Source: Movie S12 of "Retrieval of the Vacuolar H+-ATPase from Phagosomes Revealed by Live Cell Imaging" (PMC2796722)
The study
The authors film living Dictyostelium discoideum cells that have eaten yeast, large particles that keep their shape, and follow the proton pump V-ATPase and other markers as phagosomes mature.

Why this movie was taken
To follow the fluid inside phagosomes in a cell pressed under agarose. The cell expresses VatM-GFP (green), a tagged transmembrane subunit of the V-ATPase. It was kept with yeast and TRITC-dextran (red, a fluid-phase marker) for 3 hours, rinsed with unlabelled buffer, covered with a thin agarose layer and filmed at once; this series was captured 4 min after observation began. All endosomal compartments except new macropinosomes should contain red dextran. Single panel: green, red and brightfield overlaid. At the start the cell has two V-ATPase-positive phagosomes, each holding two yeast and some dextran. Contractile vacuole membranes, also rich in V-ATPase, lie in the bottom right quadrant. Zeiss LSM510 confocal; the general interval on this microscope was 3.9 s unless otherwise indicated, not confirmed for this movie. No clock or scale bar.

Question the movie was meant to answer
Do the size, fluid content and membrane of the yeast-containing phagosomes change over time, and if so, how?

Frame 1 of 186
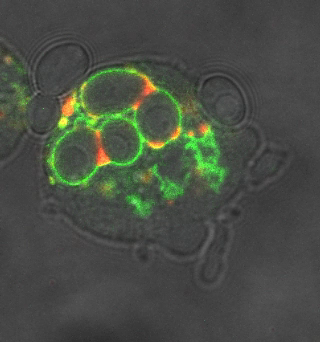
This flattened Dictyostelium cell is digesting yeast in two acidifying phagosomes, each wrapped around a pair of yeast that the cell cannot deform. VatM-GFP, in the membrane sector of the proton pump, outlines both pairs almost continuously, so the V-ATPase is already in place; the label reports where the pump is, not the pH. The membrane hugs the rigid walls so tightly that fluid has room only where they curve apart: TRITC-dextran fills the wedge between the two yeast of each pair and collects in small crescents at one yeast's edge. Smaller dextran-filled endosomes, some with VatM, lie nearby, next to the phagosomes and toward the cell margin. The ragged VatM-rich patches with little dextran are contractile vacuole membranes, which use the pump for water expulsion rather than digestion. The yeast outside the cell lack a VatM rim.

In Dictyostelium generally, phagosomes acidify, later lose the V-ATPase by retrieval in small vesicles, become neutral and expel their remains. Fluid and membrane can also be exchanged with endosomes by fusion and fission. Since the yeast keep their shape, any swelling or shrinkage must show up in these dextran pockets and the membrane around them. At present both phagosomes are tight, pump-rich and hold little fluid, probably still in the acidic phase.

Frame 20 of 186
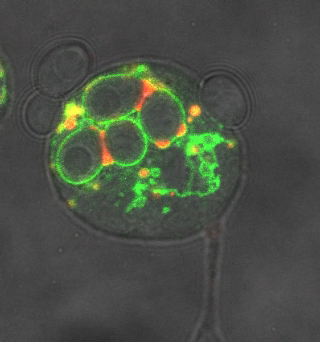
Both phagosomes still hold their pumps and have gained, at most, a little fluid. VatM still rings each pair of yeast, so there is no sign of pump retrieval. The dextran crescents on one yeast of the upper pair have rounded into plumper pockets that push the membrane outward, while the wedges between yeast have changed little. This could be a small delivery of endosomal fluid, or the same fluid redistributed as the cell is pressed and the focal plane shifts. Small dextran endosomes, some with VatM, move about and come close to the phagosomes, but no clear fusion is visible.

The contractile vacuole network changes most. Its ragged patches resolve into small ring-like bladders, and a thin VatM tubule comes to link the two main patches around the dark, organelle-free area, probably the nucleus. This suggests active remodelling of its water-collecting membranes. Meanwhile the cell withdraws its short projections and rounds up, leaving one long, thinning process.

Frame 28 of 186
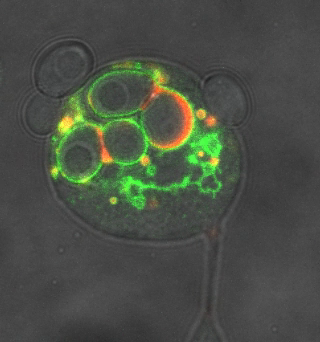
The upper phagosome moves its fluid around one yeast and probably gains some, without shedding its pumps. Its two dextran pockets first merge along the yeast's lower edge. The dextran then spreads up the outer side and quickly thickens into a broad crescent that reaches the wedge between the two yeast. VatM still lines the outside of this crescent, so pump-bearing membrane has lifted off the rigid wall.

The wedge narrows and dims meanwhile, so some of the fluid probably flowed from there as the yeast shifted. The crescent looks larger than the pockets and the lost wedge volume combined, suggesting fluid delivery, perhaps from the dextran endosomes crowding alongside, but no fusion is resolved and a focal shift could contribute. The lower phagosome keeps its wedge and tight membrane, which argues against uniform compression of the cell.

Near the probable nucleus, the contractile vacuole network loses one fine tubule while the main link thickens.

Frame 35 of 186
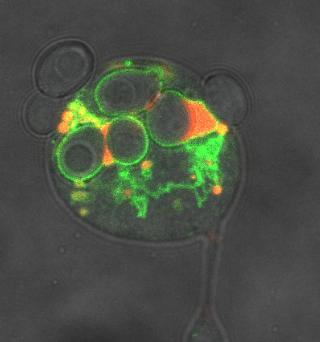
The upper phagosome gathers its fluid on one side, and its membrane is drawn out into a point. Dextran leaves the yeast's lower edge as the outer crescent thickens; the bulge then tapers into a cone toward the cell margin while the rigid yeast stays round. A sac inflated only from within would swell smoothly, so a directed force is likely: something may pull on the tip, or the cortex may squeeze the membrane tight around the yeast and drive fluid to one end. Neither actin nor microtubules are labelled. In a companion movie with an actin label, actin caps the yeast-bearing end of a phagosome as its fluid is displaced, which makes squeezing plausible here. VatM still follows both flanks of the cone, so the stretched membrane keeps its pumps.

Much of the cone could be fluid moved from the crescent; some gain is possible, but a single optical plane cannot settle it. Two dextran endosomes beside the phagosome come together, and a single spot then sits at the cone's tip. Whether they fused is unclear, and no opening into the phagosome is resolved. The lower phagosome stays tight.

Contractile vacuole membrane packs densely beneath the cone, while a nearby ring-like bladder collapses into irregular tubules, either discharging or reshaping.

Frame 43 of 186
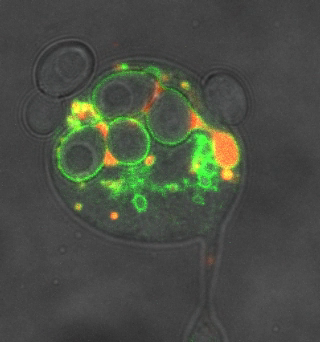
The upper phagosome is now parting with most of the fluid it had gathered, by budding rather than swelling. Its cone lengthens along the cell margin, the tip rounds into a lobe, and the base then narrows to a thin neck, leaving a small dextran wedge against the yeast. The lobe and wedge together look roughly as large as the earlier cone, so fluid is mostly being moved out rather than added. A dextran endosome stays just ahead of the tip without merging. The driving force is not labelled: pulling at the tip, or constriction around the yeast that pushes fluid out, would both fit. VatM lines the neck and lobe and still rings the yeast, so pump-bearing membrane leaves with the fluid. On the outward face of the pair's outer yeast, however, the VatM rim is already about 40% dimmer than at the start, more than on the lower phagosome; dilution, loss of pumps or tilt could explain that. Leaving in one large lobe is unlike pump retrieval in small vesicles. Scission is not yet visible.

The lower phagosome keeps its tight, pump-rich membrane. Contractile vacuole membrane beside the lobe opens into several small bladders, and another rounds up beyond the nucleus, probably refilling, while the link between the patches becomes patchy.

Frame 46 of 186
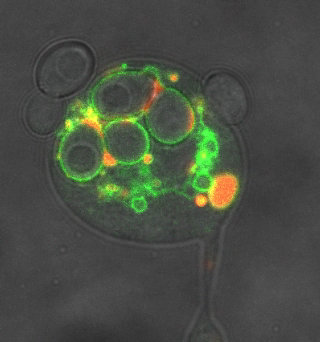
The upper phagosome has now cut off its dextran-filled lobe as a large separate vacuole. The neck disappears within a single frame step, immediately after it had thinned. The wedge left on the yeast at once flattens to a thin crescent, and the lobe rounds up. This recoil suggests that the membrane was under tension. The vacuole then keeps travelling along the cell margin toward the base of the long process at a steady pace, about a third of a yeast diameter per frame, with the small dextran endosome still beside it. Its motor is unlabelled; in a companion movie, actin assembles behind a vacuole freed in the same way and drives it along, so actin propulsion is the leading candidate.

The phagosome is smaller and tight around its yeast, still ringed by VatM. The vacuole carries only a thin VatM rim, so both products keep pumps: this is bulk removal of fluid with some membrane, not pump clearance.

In the lower phagosome, the upper dextran wedge spreads toward neighbouring endosomes, whose dextran dims; delivery or simple displacement is possible. A contractile vacuole bladder touching the new vacuole swells, probably filling, and a fine tubule again extends beneath the nucleus.

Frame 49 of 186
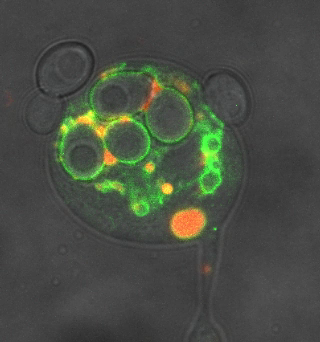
The new vacuole now travels through the cytoplasm as an independent compartment, confirming that scission was complete. It moves past the base of the long process and away from its parent phagosome, bending briefly into a kidney shape before relaxing to an oval. A soft sac could bend like this when pushed from behind, as by the actin seen indenting a freed vacuole in a companion movie, or when dragged or squeezed past an obstacle; actin is not labelled here. The vacuole keeps its dextran and thin VatM rim. The small endosome no longer accompanies it: it runs ahead beneath the nucleus, then pauses near the central contractile vacuole membranes, so their earlier pairing did not commit them to fuse or to share one route.

The upper phagosome's leftover crescent thins almost to nothing over a few frames while VatM still encircles the yeast, faintly on the outward face. Its fluid may have spread within the phagosome or left in small carriers; none is seen budding. The lower phagosome's upper dextran separates into distinct pockets, while its lower wedge persists.

The contractile vacuole bladder that touched the vacuole stays enlarged and dextran-free after they part, arguing against fusion.

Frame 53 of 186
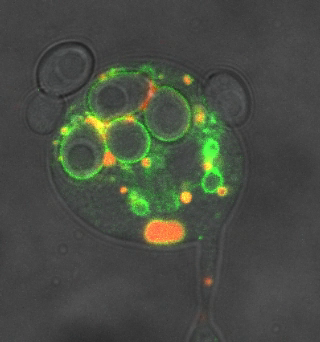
The budded vacuole keeps its fluid and pumps as it travels along the cell cortex, away from the base of the long process. It slows as its oval becomes angular, then a blunt-ended block parallel to the margin, with a similar area in the plane. It is therefore being deformed rather than drained, probably by a push from behind or a pull ahead combined with confinement against the cortex. It has not fused or been expelled, and its VatM rim persists.

The parent phagosome stays tight without refilling, but its VatM is uneven: the face of the outer yeast toward the cell margin has only about half of its original signal, while the inner face stays bright. The dextran wedge between its two yeast remains. In the lower phagosome, the separate upper dextran pockets join into a more continuous band, so that separation was reversible. A dextran endosome moves up against the lower edge of one of this phagosome's yeast and stays there for several frames, but it remains a distinct spot: contact, not demonstrated fusion.

The contractile vacuole bladder beyond the nucleus is drawn into a teardrop, then rounds again while its fine tubule disappears. Endosomes touch this network, yet its lumens stay dextran-free, again showing that the two pump-rich systems remain separate.

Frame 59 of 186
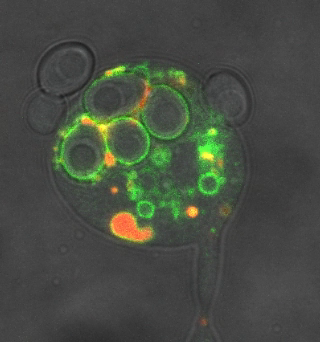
The upper phagosome is losing VatM from the side of its outer yeast that faces the cell margin: the rim there falls to under a third of its starting level, while the face toward the cell interior stays bright and the lower phagosome changes little. VatM and dextran-bearing membrane collects just above this yeast, under the margin. The dextran wedge between the pair is still present, so the phagosome has not clearly opened. Pumps may be withdrawn locally, or the yeast may be tilting.

The budded vacuole moves on along the cortex by sending a narrow lobe ahead and then pouring its fluid into it. For several frames it barely advances and only bulges and flattens; then a blunt nose extends away from the long process, and one frame later most of the dextran fills a swollen front, leaving a tapered tail. Its area stays similar, so this is deformation without clear fluid loss. A sac squeezed from the rear would do this, and actin is seen squeezing a freed vacuole in a companion movie, but pulling ahead is not excluded. A fine VatM strand from the contractile vacuole network briefly reaches toward it, without visible dextran transfer.

The endosome against the lower phagosome's yeast moves off and fades, so that contact now looks transient. A small contractile vacuole bladder beyond the nucleus collapses into a dense patch, by discharge or reshaping.

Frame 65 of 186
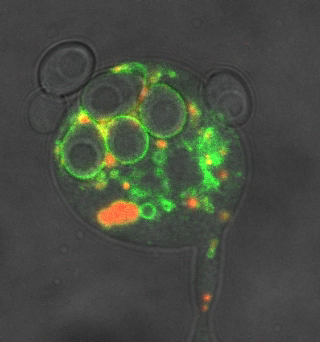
The upper phagosome comes close to opening at the cell margin. On the outward face of its outer yeast VatM drops to about a tenth of its original level, and the dextran wedge between the two yeast dims by a third or more. The yeast itself creeps toward the margin and stays sharply focused, and VatM remains bright on its inner face, so a general loss of pumps or a simple shift of focus is less likely than local thinning of the phagosome and cell membranes. The lower phagosome stays pump-ringed and tight.

The budded vacuole reshapes along its route. It draws in its tapered tail and rounds up as the dextran flows forward, then elongates again, away from the long process. A small dent comes and goes, with little change of area. Pushes against the soft sac alternating with recoil would explain this better than drainage. A contractile vacuole bladder stays pressed against it, dextran-free, so prolonged contact has not led to mixing.

The larger contractile vacuole bladder beyond the nucleus shrinks slightly, then collapses within a frame or two into a dense VatM patch that later spreads out. This abrupt loss of lumen fits discharge, with the membrane retained for refilling, although no pore is visible. Other endosomes enter the long process, showing that it still receives traffic.

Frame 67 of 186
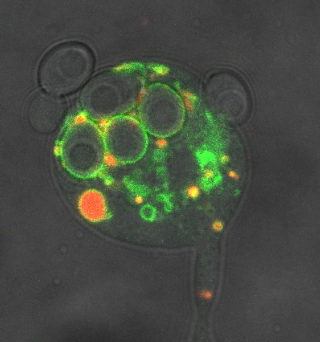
The upper phagosome now appears to open to the outside. Almost no VatM is left on the outward face of its outer yeast, and the dextran wedge that lay between the pair falls to about a quarter of its level at frame 59, as expected if fluid escapes into the medium. VatM still lines the inner side of this yeast and rings its partner, so the pump is missing only where the yeast meets the cell margin. No pore is resolved, and fluid spreading out of the focal plane could also dim the wedge. The lower phagosome keeps its full rim; its upper dextran band shrinks to a smaller pocket, perhaps redistributed fluid.

The budded vacuole surges along the cortex, away from the long process and toward the lower phagosome, again by pouring its fluid into its leading end. In one frame step the front rounds up while a narrow, dimmer dextran tail trails behind; in the next the tail empties, leaving a compact oval with a small VatM-bearing tag at its rear. A rounder sac needs less membrane, so the tag is probably surplus pump-bearing membrane. Squeezing from the rear fits this emptying of the tail.

The contractile vacuole bladder is left behind, still round and dextran-free, confirming that its prolonged contact was not fusion. Beside the nucleus, contractile vacuole membrane condenses into a dense knot.

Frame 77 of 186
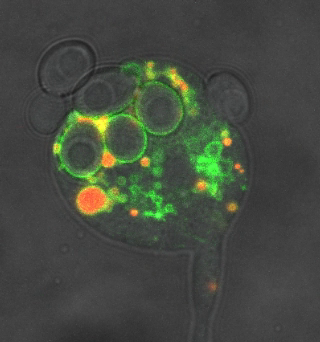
The upper phagosome's outer yeast is being exposed to the outside, probably by exocytosis. It moves outward until its bare wall presses against a yeast outside the cell, with no VatM rim and no visible layer of cell between them, and its wall takes on the dark, sharp edge of the external yeast. The dextran wedge is almost gone. VatM still lines the yeast's inner face, so the cell holds it in an open, pump-bearing cup while its partner stays ringed inside. Normally phagosomes lose the V-ATPase before exocytosis (PMC5900056); the pumps still lining the inner face make this resemble the premature release shown in companion movies, where a vacuole also separates first.

The budded vacuole draws up beside the lower phagosome, bends into a kidney, then rounds up and stops surging, as expected when the driving force ceases. Its dextran stays bright. A cluster of small, VatM-rich vesicles with weak dextran now lies against its inner face. Some were already nearby, so this could be docking as well as budding; neither fusion nor scission is resolved.

In the lower phagosome, the upper wedge brightens in VatM and dextran while the adjacent pocket flattens into a band, probably shifted fluid overlapped by pump-bearing vesicles. The round contractile vacuole bladder collapses quickly into a dense patch, probably discharging, while a new bladder opens beside the nucleus.

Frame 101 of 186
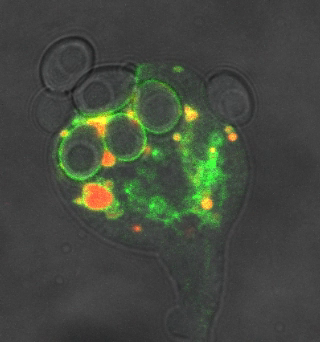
The cell keeps the expelled yeast seated in an open cup while it redirects its movement. The yeast's outward wall stays bare and dark-edged, like the free yeast it touches, and only its inner side is lined by VatM, so the exposure lasts rather than being a flicker. A small bleb appears where the cell margin meets this yeast. Its partner remains ringed, and no dextran returns between them. The lower phagosome stays tight and pump-ringed; its upper wedge persists, and small dextran spots gather between the phagosomes without demonstrated entry.

The long process widens at its base into a broad, lobed extension, with a bleb farther along its edge. VatM membrane and a dextran endosome appear inside as it widens, so cytoplasm probably flows in with organelles.

The budded vacuole stays beneath the lower phagosome, swinging between oval, angular and irregular shapes; its bright core is only slightly smaller than soon after separation. VatM-rich vesicles and lobes with weak dextran surround much of it. They could be docked endosomes or surplus membrane being pinched off; no fusion or scission is resolved.

Along the ringed partner yeast, clustered endosomes draw out into a long strand, then shorten into a compact group. The contractile vacuole bladder beside the nucleus enlarges, then collapses into dense membrane, probably discharging.

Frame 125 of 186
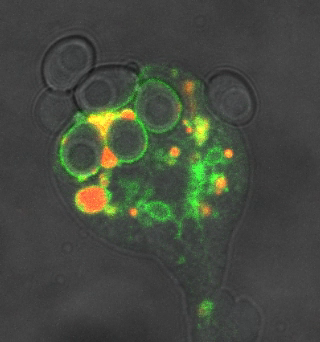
The lower phagosome now holds more dextran in this plane at two places. Its upper wedge thickens into a band along one yeast and dextran gathers there into a domed pocket, while its lower wedge also grows by roughly half. Fluid is therefore not just moving from one visible wedge to another. Small dextran endosomes lie between the phagosomes as the dome forms, and one above it disappears just as the dome fills out, which fits fusion; no opening is resolved, and flow from outside the focal plane or a focal shift could contribute. VatM still rings this phagosome.

The outer yeast of the upper phagosome stays bare on its outward side and VatM-lined only on its inner side; its partner remains ringed.

The budded vacuole keeps its bright dextran while bending into a kidney and becoming compact again. Fewer VatM-rich vesicles surround it, and several now bridge toward the lower phagosome. Beside the ringed partner, the clustered endosomes again stretch and regroup, shedding or uncovering dextran spots. A VatM compartment with weak dextran travels down the broadened process, where a new bleb forms on the opposite side, supporting continued transport. The contractile vacuole bladder under the nucleus slowly enlarges without collapsing, probably filling, while its neighbouring tubule extends and curls.

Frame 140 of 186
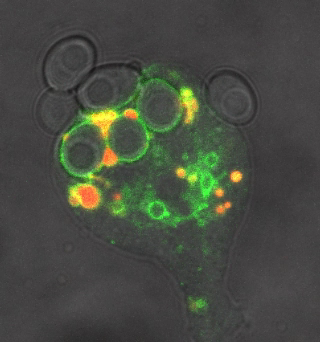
The lower phagosome stops accumulating fluid and holds what it has: its dextran dome and both wedges persist at much the same size under a continuous VatM rim, and no cone or neck forms. The resemblance to the upper phagosome before budding has therefore not led to scission so far.

The budded vacuole stays beside it but reshapes, flattening against the phagosome and then tapering. By the end its bright dextran core is smaller in the plane, with VatM-rich, weakly dextran-filled lobes on its cortical side, where few were before. Membrane may be budding off with some fluid, or docked vesicles may have rolled around it; no scission is resolved.

The endosome cluster stretches, dips toward the contractile vacuole, then swings back to lie along the upper phagosome within a few frames, as motor-driven traffic would, without visible delivery.

The contractile vacuole bladder beneath the nucleus shrinks to a tight ring rather than collapsing, while a tubule again joins the patches. On the process, the bleb shrinks and wrinkles, probably as its cortex contracts.

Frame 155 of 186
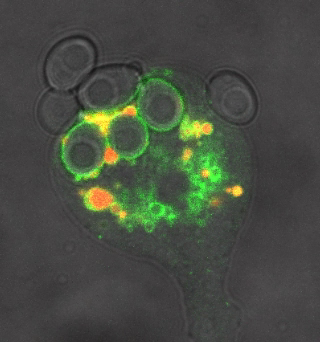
The budded vacuole is slowly becoming smaller in the plane while exchanging or docking with small neighbours. Although its outline broadens at moments, its bright dextran core averages about 15% less than at frame 140 and roughly a third less than just after separation. The VatM-rich lobes on its cortical side thin out. A VatM-rimmed vesicle with weak dextran, which had rounded up against those lobes, hangs beneath the vacuole, slides around its underside and by the end sits on its inward side; a brighter dextran vesicle approaches through the cytoplasm and joins it to form a chain. The first could have budded from the vacuole, carrying membrane and a little fluid; the second favours docking. No scission or fusion is resolved.

In the lower phagosome the dome holds nearly steady and the lower wedge shrinks modestly, again without a cone or neck, so its gain was partly temporary or partly a matter of focus. The vesicles that bridged toward the vacuole now lie along the phagosome's underside. The endosome cluster by the ringed partner yeast repeatedly swings away and back, its bright dextran end staying distinct from the VatM-rich part.

Contractile vacuole membrane spreads into broader patches with new small bladders, and the link beneath the nucleus breaks up. The VatM compartment leaves the process or the focal plane.

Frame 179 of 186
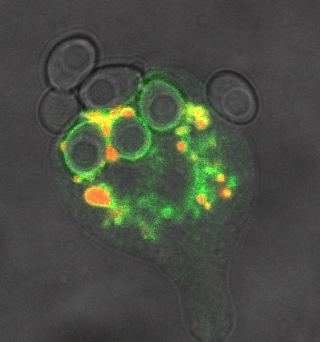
The budded vacuole keeps changing shape beside the lower phagosome and remains smaller. It rounds up, draws out a short point, then settles into a teardrop tapering toward its inward-side neighbours. Its dextran stays bright, but in the plane its core falls a little further, to just over half of its size soon after separation, while VatM around it becomes relatively stronger. Shrinkage that concentrates pump-bearing membrane would do this; brightness is near the display limit, so it cannot show whether dextran is being lost or only water. The chain of distinct dextran vesicles gives way to a ragged, VatM-rich cluster with weak dextran. Vesicles may have exchanged places or merged, but no fusion is resolved.

The lower phagosome keeps its VatM rim; its dome flattens slightly while its wedges persist, and it approaches no scission. The expelled yeast remains bare outside its VatM-lined inner face, and its partner stays ringed. Near the nucleus, a dextran-bright endosome and a VatM-rich one travel side by side without mixing, then move up under this partner.

Two contractile vacuole bladders shrink into dense membrane, probably discharging. A VatM compartment with weak dextran enters the process, and a similar one is later back in the cell body, suggesting two-way transport. The process loses its bleb and its end comes into view, consistent with retraction.

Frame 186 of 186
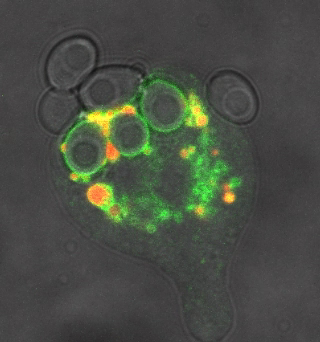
The cell ends the movie with its lower phagosome sealed and pump-ringed, one yeast of the upper pair exposed at its margin, and the budded vacuole still separate. The exposed yeast keeps its bare, dark-edged outer wall and a VatM lining only on its inner side; its partner remains ringed. The vacuole relaxes from a teardrop to a near-sphere, about half its original size in the plane, and the ragged cluster at its inward end resolves into a VatM-rimmed vesicle with weak dextran. Its dimmer lumen beside the bright vacuole means the two have not freely mixed.

On the lower phagosome, a small VatM-rich knob appears within a frame or so on the membrane facing the cell interior and remains to the end. It could be a docked vesicle or the start of pump-bearing membrane budding; one unreleased knob does not show retrieval. The dome and wedges persist. The endosome cluster swings briefly from the upper phagosome's remaining yeast, then realigns along it, without visible delivery.

Overall, the upper phagosome gathered fluid, cut off a large VatM-bearing vacuole, thinned on its outward side and then probably released one yeast while pumps still lined its inner face. The lower one gained and redistributed fluid without comparable scission. Bulk fluid and membrane can therefore leave a phagosome without prior wholesale pump removal.

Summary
Times assume the unconfirmed 3.9 s interval. The cell begins with two V-ATPase-ringed phagosomes, whose rigid yeast leave room for dextran only in wedges and crescents. By about 2.7 min (frame 43) the upper phagosome has gathered fluid beside one yeast and drawn it out through a narrow neck. At about 2.8 min (between frames 43 and 44) the neck breaks, releasing a large dextran vacuole with a thin VatM rim. This vacuole surges along the cortex and settles beside the lower phagosome by about 5 min, among small VatM-rich vesicles. Meanwhile VatM fades from the outward face of the upper pair's outer yeast, to about half by 3.1 min (49), under a third by 3.8 min (59) and a tenth by 4.2 min (65). Between about 3.8 and 4.4 min (59–69) the dextran wedge beside it disappears, and by about 4.9 min (77) its bare wall presses against a yeast outside the cell. It stays exposed to the end (12 min), lined by VatM only on its inner side; its partner remains ringed. The lower phagosome builds a dextran dome by about 8 min (125), without scission. Contractile vacuole bladders form and collapse throughout, and stay dextran-free.

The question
Largely answered. Size, fluid and membrane all change. The upper phagosome gathers fluid (frames 28–35), extends a neck (43) and loses most of that fluid with some membrane in one scission (44). VatM on both products shows that size can drop without wholesale pump removal. The phagosome then thins on its outward side and probably opens (59–77), releasing a yeast while VatM still lines the inner face. This matches the sequence that companion movies label premature exocytosis: a V-ATPase-rich vacuole separates, then the yeast is released. In ordinary transit the V-ATPase is removed first (PMC5900056). The budded vacuole falls to about half its area in the plane by the end. The lower phagosome's dome and lower wedge (125) show that fluid can also accumulate, partly temporarily. Fusion is not proved: no pore is seen, and one optical plane cannot give volume.

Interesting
1. The outer yeast is probably exocytosed from a still pump-bearing phagosome. Its outward VatM and the neighbouring dextran vanish together, it moves outward, and its wall comes to look like that of external yeast, while it stays in focus and the lower phagosome keeps its rim. High confidence that it becomes exposed, moderate that the phagosome fused with the plasma membrane, since no pore is resolved. Whether the pair's compartment divided first, keeping the partner sealed, is unknown. Test: add a dye outside, with a plasma membrane marker and z-stacks; a pH-sensitive yeast label would show whether the lumen was acidic.

2. The freed vacuole's kidney bends, forward pouring and emptying tail suggest a push from behind. In a companion movie, actin gathers behind such a vacuole, indents it and drives it along. Moderate confidence in actin propulsion, because actin is unlabelled here; the force that formed the neck is less certain. Test: repeat with an actin marker and dextran, then add latrunculin after scission.

3. The budded vacuole's bright core shrinks to about half its area, mostly late, as VatM-rimmed vesicles with weak dextran appear beside it. A slight focal change near the end is too small to explain all of this. It may lose fluid and membrane in small carriers, lose water or become taller. Moderate confidence in the smaller cross-section, low in its cause. Test: measure three-dimensional volume and total dextran without saturation; water loss alone would conserve dextran.

